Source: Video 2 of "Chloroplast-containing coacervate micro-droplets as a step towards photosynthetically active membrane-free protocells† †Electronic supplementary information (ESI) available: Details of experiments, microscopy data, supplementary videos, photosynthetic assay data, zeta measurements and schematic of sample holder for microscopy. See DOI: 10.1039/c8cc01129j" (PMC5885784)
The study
The authors isolate intact chloroplasts from spinach leaves and mix them with membrane-free, polymer-rich liquid droplets (coacervates) made from PDDA and carboxymethyl-dextran, as a model of a protocell. They ask how the organelles and droplets interact and whether the chloroplasts still work.

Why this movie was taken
It looks closely at contact between chloroplasts (net negative surface, about -25 mV) and positively charged droplets (about +20 mV in pure water). It is a single-panel optical microscopy view in natural colour, with no fluorescent marker: green is chloroplast pigment, and droplets are pale, round and low in contrast. Isolated chloroplasts are curved circular plates about 5 µm wide and 1 µm thick. In related recordings, chloroplasts were added to droplets settled on a glass coverslip. The video is stated to be in real time; there is no printed clock or scale bar.

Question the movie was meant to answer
What happens to the chloroplasts and to the droplet surface when they meet, and over what time?

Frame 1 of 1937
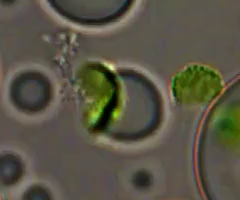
Spinach chloroplasts, taken out of their cells, are meeting coacervate droplets: dense, membrane-free liquids of positively charged PDDA and carboxymethyl-dextran, kept round by interfacial tension. In a leaf, the chloroplast's double envelope encloses the stroma and the stacked thylakoids, whose chlorophyll captures light. Its outer surface carries net negative charge, probably from acidic lipids and proteins, so it should be drawn to the positive droplets. The experiment asks whether contact leaves the organelle stuck at the surface, spread over it or engulfed, and whether the droplet deforms or the chloroplast is damaged.

Contact has already begun. One bent chloroplast sits in the outline of a medium-sized droplet of similar size: the droplet's margin runs into its two ends, and its convex face bulges toward the droplet's centre. It may therefore be partly embedded, with polymer liquid wetting that face, although overlap above or below the droplet could look the same. A second, with a granular interior that probably reflects grana, sits at or very near the edge of the large droplet, whose outline remains smooth there. Blurred pigment within that droplet's outline belongs to at least one more chloroplast, but a single focal plane cannot tell whether it is inside or on the upper or lower surface. Several smaller droplets carry no chloroplast. The fine granules beside the first chloroplast may be organelle debris or polymer aggregate.

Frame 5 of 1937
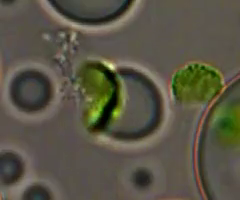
Neither the chloroplasts nor the droplets visibly changed over these four frames, which is only a fraction of a second if playback is close to a usual video rate. The bent chloroplast keeps its curve against the medium droplet, and the granular one keeps its place at the edge of the large droplet. Neither spreads, sinks in or loses pigment, so any wetting or engulfment is slower than this interval.

The fine granules beside the bent chloroplast also hold their arrangement. Free submicrometre particles in water would probably jitter noticeably in this time, so these are more likely stuck to one another, to the glass or to the chloroplast, as aggregated polymer or organelle debris would be. The interval is too short to tell whether the chloroplasts are firmly adhered or merely resting beside the droplets.

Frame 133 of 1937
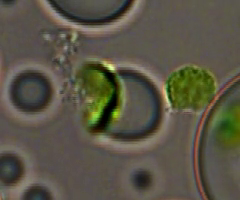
The granular chloroplast is still mobile beside the large droplet, so its surface is not yet firmly bound. Over about 4 to 5 seconds, if playback is near 25–30 frames per second, it jitters back and forth and ends a fraction of its width nearer the medium droplet. Such irregular steps fit Brownian motion, perhaps with weak flow or a loose tether. Its flat lower edge has sharpened, with a few specks at one corner, which suggests that the thin plate has tilted or shifted in focus rather than changed shape. Its grainy pigment remains, with no sign of bursting.

The bent chloroplast, by contrast, holds its position and curve against the medium droplet, which strengthens the case for adhesion there, although attachment to the glass could also hold it. Both droplets keep smooth outlines, so neither visibly spreads over a chloroplast. Opposite net charge has therefore not produced rapid engulfment; limited contact or weaker attraction in this medium could explain that.

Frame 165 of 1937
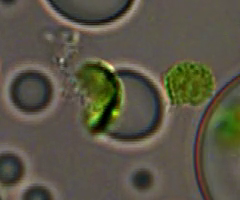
The granular chloroplast remains loosely held between the two droplets. In just over a second, if playback is 25–30 frames per second, it makes one small step of about a tenth of its width away from the large droplet, then largely stays there. A narrow gap now seems to separate it from that droplet, so the droplet has not captured it. Its lower corner stays close to the medium droplet's margin, where a speck persists; a weak attachment there is possible, but a pause between Brownian steps would look the same.

The dark spots that sharpen in its interior and fade again probably reflect a focus change through grana or other dense bodies, because the bent chloroplast's dark band and the large droplet's rim change and largely recover with them. That reversal argues against thylakoid reorganization, wetting or droplet deformation. The bent chloroplast stays in place and both keep their pigment, so there is still no sign of engulfment or lysis.

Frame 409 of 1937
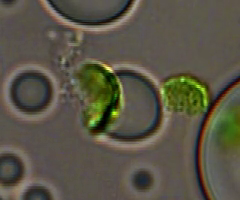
The granular chloroplast has gone from loosely held to apparently lodged in the gap between the medium and large droplets. For the first 3 seconds or so, assuming 25-30 frames per second, it keeps wandering, by up to about a tenth of its width, and stays clear of the large droplet. It then drops back into the gap by about a fifth of its width in roughly 2 seconds, more than half of that in a single step lasting under half a second, and is nearly still for the last 3 to 4 seconds. The loss of its earlier jitter suggests capture, probably by electrostatic attraction of its negative envelope to both positive surfaces. Simple wedging or sticking to the glass could also hold it.

Its visible face shortens as its outer curve brightens, so the thin plate has probably tilted as it settled; a lasting focus change contributes to the brightening. Both droplets keep smooth margins, so contact has not yet visibly indented them or drawn the chloroplast in. The bent chloroplast stays put, and both retain pigment without visible rupture.

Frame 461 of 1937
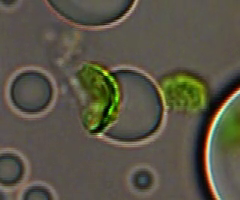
The chloroplasts and droplets hold their arrangement over about 2 seconds at 25-30 frames per second. The rims of even isolated droplets change together with the chloroplast textures, so the focal plane has shifted; the large droplet's heavier edge is not evidence of pigment or polymer building up there. The granular chloroplast stays between its two droplets without renewed jitter, which supports it being held, although the shadow at the large droplet's rim hides whether they touch.

The new plane shows more sharply the medium droplet's margin meeting both ends of the bent chloroplast, whose convex face bulges toward the droplet's centre. This supports partial embedding, with the fluid interface wetting its envelope, but overlap above or below the droplet could still look the same. Both organelles keep their pigment, and nothing shows engulfment advancing or lysis.

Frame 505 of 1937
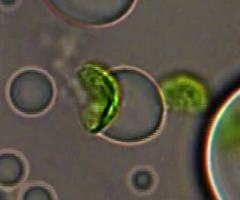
The chloroplasts and droplets keep their arrangement for about another 1.5 to 1.8 seconds at 25–30 frames per second. The rims of isolated droplets fade and partly recover together with the chloroplast textures, so a passing focus change, not wetting or thylakoid rearrangement, explains the altered outlines.

This focus change gives a small test of the bent chloroplast's contact. The medium droplet's margin keeps ending at the chloroplast's two tips, and no rim can be traced across the organelle at any of these focal depths. That modestly favours partial embedding, with the polymer liquid wetting the envelope until interfacial tension and adhesion balance. Dense pigment could still hide a rim passing above or below. The tips do not sink further in, so any wetting is stalled or too slow to see here.

The granular chloroplast also stays beside the medium droplet without renewed jitter, consistent with capture, wedging or attachment to the glass. Neither organelle visibly loses pigment or ruptures.

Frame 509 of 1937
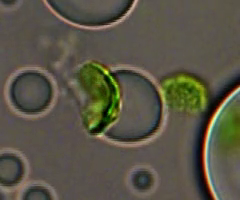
The chloroplasts and droplets hold their arrangement over these four frames, under 0.2 seconds at 25-30 frames per second. The dark edges of isolated droplets, which touch no chloroplast, thicken along with the texture changes in both organelles. A focus shift therefore explains the altered outlines, not new wetting or polymer build-up.

The new focal depth shows the granular chloroplast's interior as many fine, separate dots, probably grana, the thylakoid stacks that concentrate chlorophyll. Their persistence after the organelle settled between the droplets argues against gross thylakoid disruption, but cannot show that the envelope is sealed or that photosynthesis works. The medium droplet stays smoothly convex where this chloroplast meets or overlaps its edge, so any adhesion there remains too weak or too limited to indent the liquid visibly.

The medium droplet's margin still ends near the bent chloroplast's two tips, compatible with stalled partial embedding, though overlap in depth remains possible.

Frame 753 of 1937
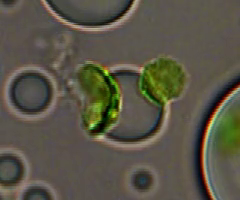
The medium droplet has captured the granular chloroplast in a jump lasting no more than about 0.16 seconds (four frames at 25-30 frames per second). The approach was gradual. About 2 seconds into this interval the organelle left the large droplet's edge. It rested against the medium droplet, pivoted about 2 seconds before the jump, and then slid a faint strip of pigment over or under the droplet's outline, while the droplet's rim could still be traced across it. In the jump it moved by about a quarter of its width and turned its round face into view. The droplet's margin now stops at its two sides, and its inner edge bulges into the polymer liquid.

Overlap without an opened rim, then a sudden jump, suggests a barrier, probably a thin water film that had to drain or break before polymer touched the envelope. Polycation binding and interfacial tension could then pull the plate in and rotate it. As it entered, the nearby free margin of the droplet moved outward by about 3% of its radius, while isolated droplets did not change. Displaced polymer liquid would do this, which favours partial embedding over sliding across the droplet and strengthens the same reading for the bent chloroplast.

Firm attachment to glass is now unlikely. The organelle keeps its pigment without visible rupture.

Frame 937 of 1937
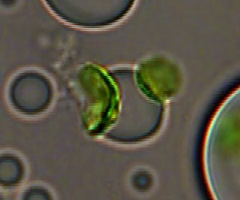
The medium droplet keeps the granular chloroplast trapped at its surface, with little further engulfment over about 6 to 7 seconds at 25-30 frames per second, while its own surface adjusts. In the first 2 seconds the free margin far from the new contact creeps outward by about 3% of the droplet's radius, probably as viscous polymer liquid displaced by the plate redistributes. The margin still ends on both sides of the organelle, most of whose round face stays outside. Capture was therefore a fast step followed by a near-halt, as expected when interfacial tension and wetting approach balance.

Within the first second or two, the exposed face loses its fine grain and sharp outline while the bent chloroplast stays crisp and isolated droplets barely change. The captured plate has probably tilted its outer part out of focus; the thicker dark band along its wetted side fits tilting or local bending. Internal damage is possible, but pigment and width persist.

The captured chloroplast also slides steadily along the rim toward the bent chloroplast over the last 4 to 5 seconds, by nearly a tenth of its width, shortening the bare margin between them. A fluid interface allows such movement. The bent chloroplast stays put, with only a late focus-related texture change.

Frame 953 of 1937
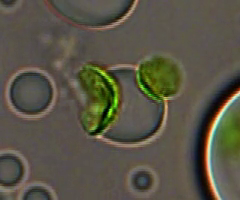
The medium droplet still holds both chloroplasts at its surface, with no further engulfment in this roughly half-second (at 25-30 frames per second). Its margin keeps ending at the same two contact points on each organelle, so the balance of wetting and interfacial tension appears unchanged.

The focal plane shifts, as the rims of isolated droplets thin together, and the captured chloroplast's exposed face begins to recover fine grain. Internal structure, probably including grana, therefore persists after capture. The earlier blur arose while isolated droplets and the bent chloroplast held their focus, so the plate itself had probably tilted its outer part away from the focal plane; recovery on refocusing argues against damage. It cannot show whether the envelope is sealed or photosynthesis works.

The edges facing the polymer liquid brighten in both chloroplasts together, so this brightening is optical. How dark that edge looks depends on focal depth, which makes the captured plate's dark band weak evidence for bending. The large droplet's heavier rim likewise probably reflects focus, since its widest level may lie at a different height, rather than polymer build-up.

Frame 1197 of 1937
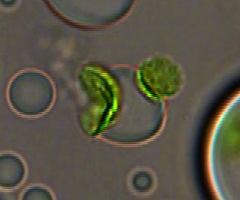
The two chloroplasts remain trapped at the medium droplet's surface, with no visible further engulfment over about 8 to 10 seconds at 25-30 frames per second. The droplet's margin meets each organelle at the same points, so wetting has reached a balance or the contact line is pinned on the envelope. The captured chloroplast's earlier slide toward its neighbour has also stopped: the bare margin between them no longer shortens, which favours pinning, although a pause in slow drift would look the same.

An early focus shift, also visible in isolated droplets, resolves distinct dots across the captured chloroplast's exposed face, and they persist. These probably include grana, so gross thylakoid organization has survived tens of seconds of contact. The polymer liquid between the organelles gains no visible pigment, arguing against major rupture; colourless stroma could still leak unseen. The bent chloroplast's new parallel bands appear with the focus shift, so they do not show thylakoid rearrangement.

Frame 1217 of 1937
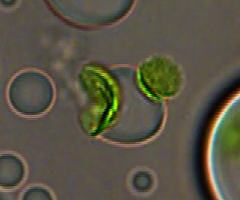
The medium droplet and its two chloroplasts stay at rest over this interval, about 0.7 to 0.8 seconds at 25-30 frames per second. The droplet's margin still meets each organelle at the same points, and neither chloroplast sinks further in, slides or turns. When free beside the large droplet, the granular chloroplast took visible Brownian-like steps on about this timescale, so its present stillness fits an envelope held by the wetted interface. Stillness alone is weak evidence, because it was also nearly still while lodged between droplets before capture. So short a pause cannot separate a true wetting balance from a pinned contact line or very slow creep.

Both organelles keep their pigment and outlines, and the captured one keeps its granular interior despite slight softening of fine detail, so no rupture is visible. The pigment within the large droplet's outline also stays blurred and in place. That chloroplast probably lies at another height, and whether it is inside the polymer liquid or on its surface remains unresolved.

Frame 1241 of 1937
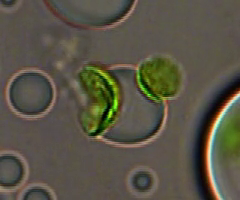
The medium droplet and its two chloroplasts remain at rest for another 0.8 to 1 second at 25-30 frames per second. The droplet's margin meets each organelle at the same places, and neither chloroplast slides, turns or sinks further in. This fits the earlier picture of fast capture followed by arrest, but the interval is again too short to separate a wetting balance from a pinned contact line or very slow creep.

The dark inner edges of isolated droplets thicken slightly as the large droplet's rim sharpens, so a small focus shift explains these changes, not polymer build-up or new wetting. Both chloroplasts keep their pigment and outlines, and the captured one stays granular across its exposed face despite slightly softer detail. No pigment appears in the polymer liquid between them, so there is still no visible sign of rupture, although a leak of colourless stroma would go unseen.

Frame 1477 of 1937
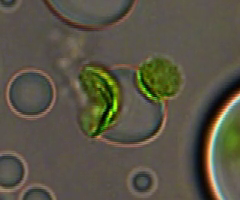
The medium droplet keeps both chloroplasts partly embedded, with no visible further engulfment over another 8 to 9.5 seconds at 25-30 frames per second. Its margin meets each organelle at the same places, and the captured chloroplast neither slides nor turns. About 24 to 29 seconds have now passed since its capture was evident. That makes steady engulfment less likely, but a wetting balance, a pinned contact line and very slow creep all remain possible.

A focus shift thins the rims of isolated droplets and thickens the large droplet's edge, so those changes are not wetting. It also sharpens the captured chloroplast's grain, so its earlier slight softening was probably optical rather than early thylakoid damage. No pigment visibly spreads into the polymer liquid.

The fine granules shift together by roughly a tenth of a chloroplast's width, mostly early on. This supports a cohesive aggregate, but one held loosely rather than firmly stuck to the glass, though focus may exaggerate the shift.

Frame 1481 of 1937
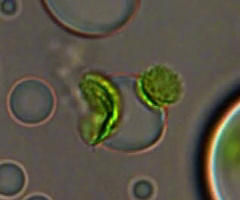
The medium droplet and its two chloroplasts keep their arrangement over these four frames, under 0.2 seconds at 25-30 frames per second. Chloroplasts, granules and droplets of every size shift together by the same amount, so the stage or camera moved. Flow or attraction would probably have displaced small and large bodies differently. Relative to the droplet, neither organelle slides, turns or sinks further in, and its margin still meets both at the same places.

If the stage moved, the sample received a small jolt that did not dislodge either chloroplast. That is compatible with a wetted, adhesive contact, but it is a weak test, because a smooth move exerts little force and a camera shift none. The captured chloroplast's grain looks crisper as the rims of isolated droplets thin, which indicates focus rather than thylakoid change. Both organelles keep their pigment and outlines, with no visible rupture.

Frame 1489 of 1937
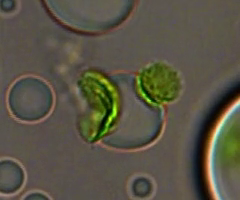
The medium droplet keeps both chloroplasts trapped at its surface, with no further wetting or engulfment over these eight frames, about 0.3 seconds at 25-30 frames per second. Chloroplasts, granules and droplets again move almost together, first one way and then partly back, as a shaken stage or camera would produce. Relative to the droplet, neither organelle slides or turns, and its margin still meets both at the same places.

If the sample itself was shaken, the quick reversal tests the contacts a little harder than the earlier one-way shift, and they held. The forces may still have been tiny, and camera motion would apply none, so adhesion strength remains unknown. The captured chloroplast's grain softens slightly as the rims of isolated droplets thicken, which points to focus rather than thylakoid damage. Both organelles keep their pigment and outlines, with no visible rupture.

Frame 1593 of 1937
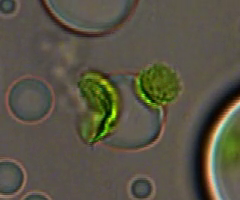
The medium droplet still holds both chloroplasts partly embedded, with no visible further engulfment over about 3.5 to 4 seconds at 25-30 frames per second. Its margin ends at the same places on each organelle, and neither visibly slides or turns along it. Arrest has now lasted roughly 28 to 34 seconds since capture, compared with under 0.2 seconds for the capture jump, so any continuing wetting must be very slow.

The fine granules move together by about a twentieth of a chloroplast's width, mostly before the late focus shift and roughly opposite to their previous shift. They therefore rock back and forth rather than drift away, as a cohesive aggregate held by a loose attachment would. Both chloroplasts stay put meanwhile, consistent with restraint by the droplet interface, though their larger size would also slow them.

Late on, the captured chloroplast's dots look more like short streaks as the rims of isolated droplets thin together. That points to a different focal level through its internal structure, not thylakoid rearrangement. Both organelles keep their pigment, with no visible rupture.

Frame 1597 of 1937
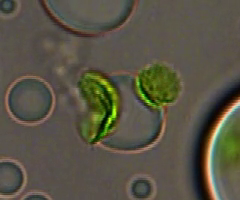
The medium droplet keeps both chloroplasts partly embedded, with no visible wetting, sliding or engulfment over these four frames, under 0.2 seconds at 25-30 frames per second. Its margin still ends at the same places on each organelle, but so short a pause adds nothing to the choice between a wetting balance, a pinned contact line and very slow creep.

The rims of isolated droplets, which touch no chloroplast, grow thicker and paler together, so the focal plane has moved again. With it, the captured chloroplast's short streaks soften back toward a finer, more even grain. Thylakoids are unlikely to rearrange and recover this fast in step with bare droplets, which supports my last reading that the streaks were optical. The slightly changed look of the fine granules can also be put down to focus, so it is not further evidence of drift. Both organelles keep their pigment and outlines, with no visible rupture.

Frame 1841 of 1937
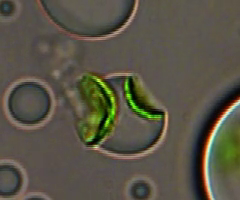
The medium droplet has captured more of the granular chloroplast in a second step, ending about 30-35 seconds of apparent arrest. After about 2 seconds more of stillness the organelle begins to turn. It completes more than half the change from round face toward edge-on within about 1.5 seconds (at 25-30 frames per second), then keeps turning slowly for another 4 to 6 seconds until nearly edge-on. Its inner edge sits deeper in the polymer liquid, and the droplet's margin now meets its two tips, farther apart than before, so rotation alone is unlikely.

The droplet's surface is rebuilt as this happens. During the turn, before the later focus shift, its free margin bulges outward by a few percent of its radius and the bent chloroplast is pushed or drawn outward by about 3% of a chloroplast's width, while isolated droplets do not change. Polymer liquid displaced by the entering plate probably does both.

A sudden restart favours a contact line that was pinned on the envelope and then broke free; rough particles at oil-water interfaces also stall this way [PMC5467241]. The slow finish fits the contact line creeping over a heterogeneous surface. The plate probably lies along the interface, convex face wetted and concave face toward water, covering more droplet surface and matching the bent chloroplast's pose. Neither organelle is engulfed.

The captured chloroplast's late loss of grain accompanies a focus shift. No pigment visibly spreads into the droplet.

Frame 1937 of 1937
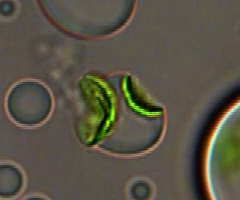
The medium droplet holds both chloroplasts in their new side-by-side pose and engulfs neither further during these last 3 to 4 seconds at 25-30 frames per second. The captured chloroplast still creeps slightly along the rim toward its neighbour, by only a few percent of its length, and mostly in the second half, after the focus shift that thins the rims of isolated droplets. This may be a last settling of the contact line. At the new depth, the droplet's margin still ends at both tips of each organelle, which supports wetting along the convex faces. The bent chloroplast's new inner dark line is probably optical.

Over roughly 65 to 77 seconds, this movie thus shows wetting steps that begin abruptly and are separated by a long arrest, ending at the interface rather than inside. The droplet's outline has been rebuilt too, with two inward-curved faces where the plates sit and a smooth round margin elsewhere. Interfacial tension and adhesion probably favour that arrangement, but slow uptake later remains possible. Both organelles keep their pigment without visible rupture; envelope integrity and photosynthesis remain untested here.

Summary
Negatively charged spinach chloroplasts meet positively charged, membrane-free polymer droplets. Charge probably attracts the organelles, while wetting of the envelope and interfacial tension probably decide where they settle. Times assume 25-30 frames per second.

One bent chloroplast already sat in the medium droplet's outline at the start, convex face inward, and stayed there. A second, granular chloroplast jittered beside the large droplet, then lodged between the two droplets by about 14-16 s (frame 409). It left the large droplet, overlapped the medium droplet's rim, and at about 25-30 s was captured in a jump lasting under 0.2 s, after which the droplet's margin ended on its sides (frame 753). Apart from early tilting and a small slide along the rim, it then held its pose for about 30-35 s. Between frames 1597 and 1841 (about 53-74 s) it turned from face-on to nearly edge-on and sank deeper, quickly for about 1.5 s and then slowly for another 4-6 s. At each step the droplet's free margin bulged outward by a few percent of its radius. By the end, both chloroplasts lay along the interface with convex faces toward the polymer liquid. Neither was engulfed, and both kept their pigment.

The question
The movie answers this partly. Frames 509, 753, 1597 and 1841 show that contact did not capture the granular chloroplast at once: it waited many seconds, was drawn in by a sudden jump, paused for half a minute, and was then wetted further. The droplet's surface restructured as it entered: frame 1937 shows the margin ending at the tips of both chloroplasts, whose convex faces replace part of the rounded outline, and the rest of the margin moved outward, probably because polymer liquid was displaced. Neither organelle visibly ruptures or enters fully.

One focal plane cannot exclude all overlap in depth, the exact timing depends on the playback rate, and only one capture is seen. The movie does not test charge as the cause, later uptake, envelope integrity or photosynthesis. In the paper's companion movie, identified by file order as the one with negatively charged droplets, a chloroplast rocks at a droplet's edge without opening its rim, which fits a role for charge.

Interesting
1. The granular chloroplast was wetted in two steps that began abruptly (frames 509-753 and 1597-1841). A water film may have delayed the first, and a contact line pinned on the envelope the second; surface roughness arrests other particles at liquid interfaces this way [PMC5467241]. The steps are clear; the causes are guesses. Many captures could be filmed at high speed with labelled polymer and envelope, varying salt and polymer charge ratio.

2. Both chloroplasts end with convex faces toward the polymer liquid (frame 1937). Bending stiffness or the area of interface covered could favour this pose, or the interface might itself bend the plate. Confidence is moderate for the pose and low for the cause, with only two organelles. Confocal imaging of many chloroplasts, compared with osmotically rounded ones, would test it.

3. The captured chloroplast left the large droplet for one already carrying a chloroplast, then slid toward that neighbour (frames 409-937). Capillary attraction between the organelles is possible, but chance is equally plausible, so confidence is low. Capture rates and slide directions could be compared on bare and occupied droplets matched for size.

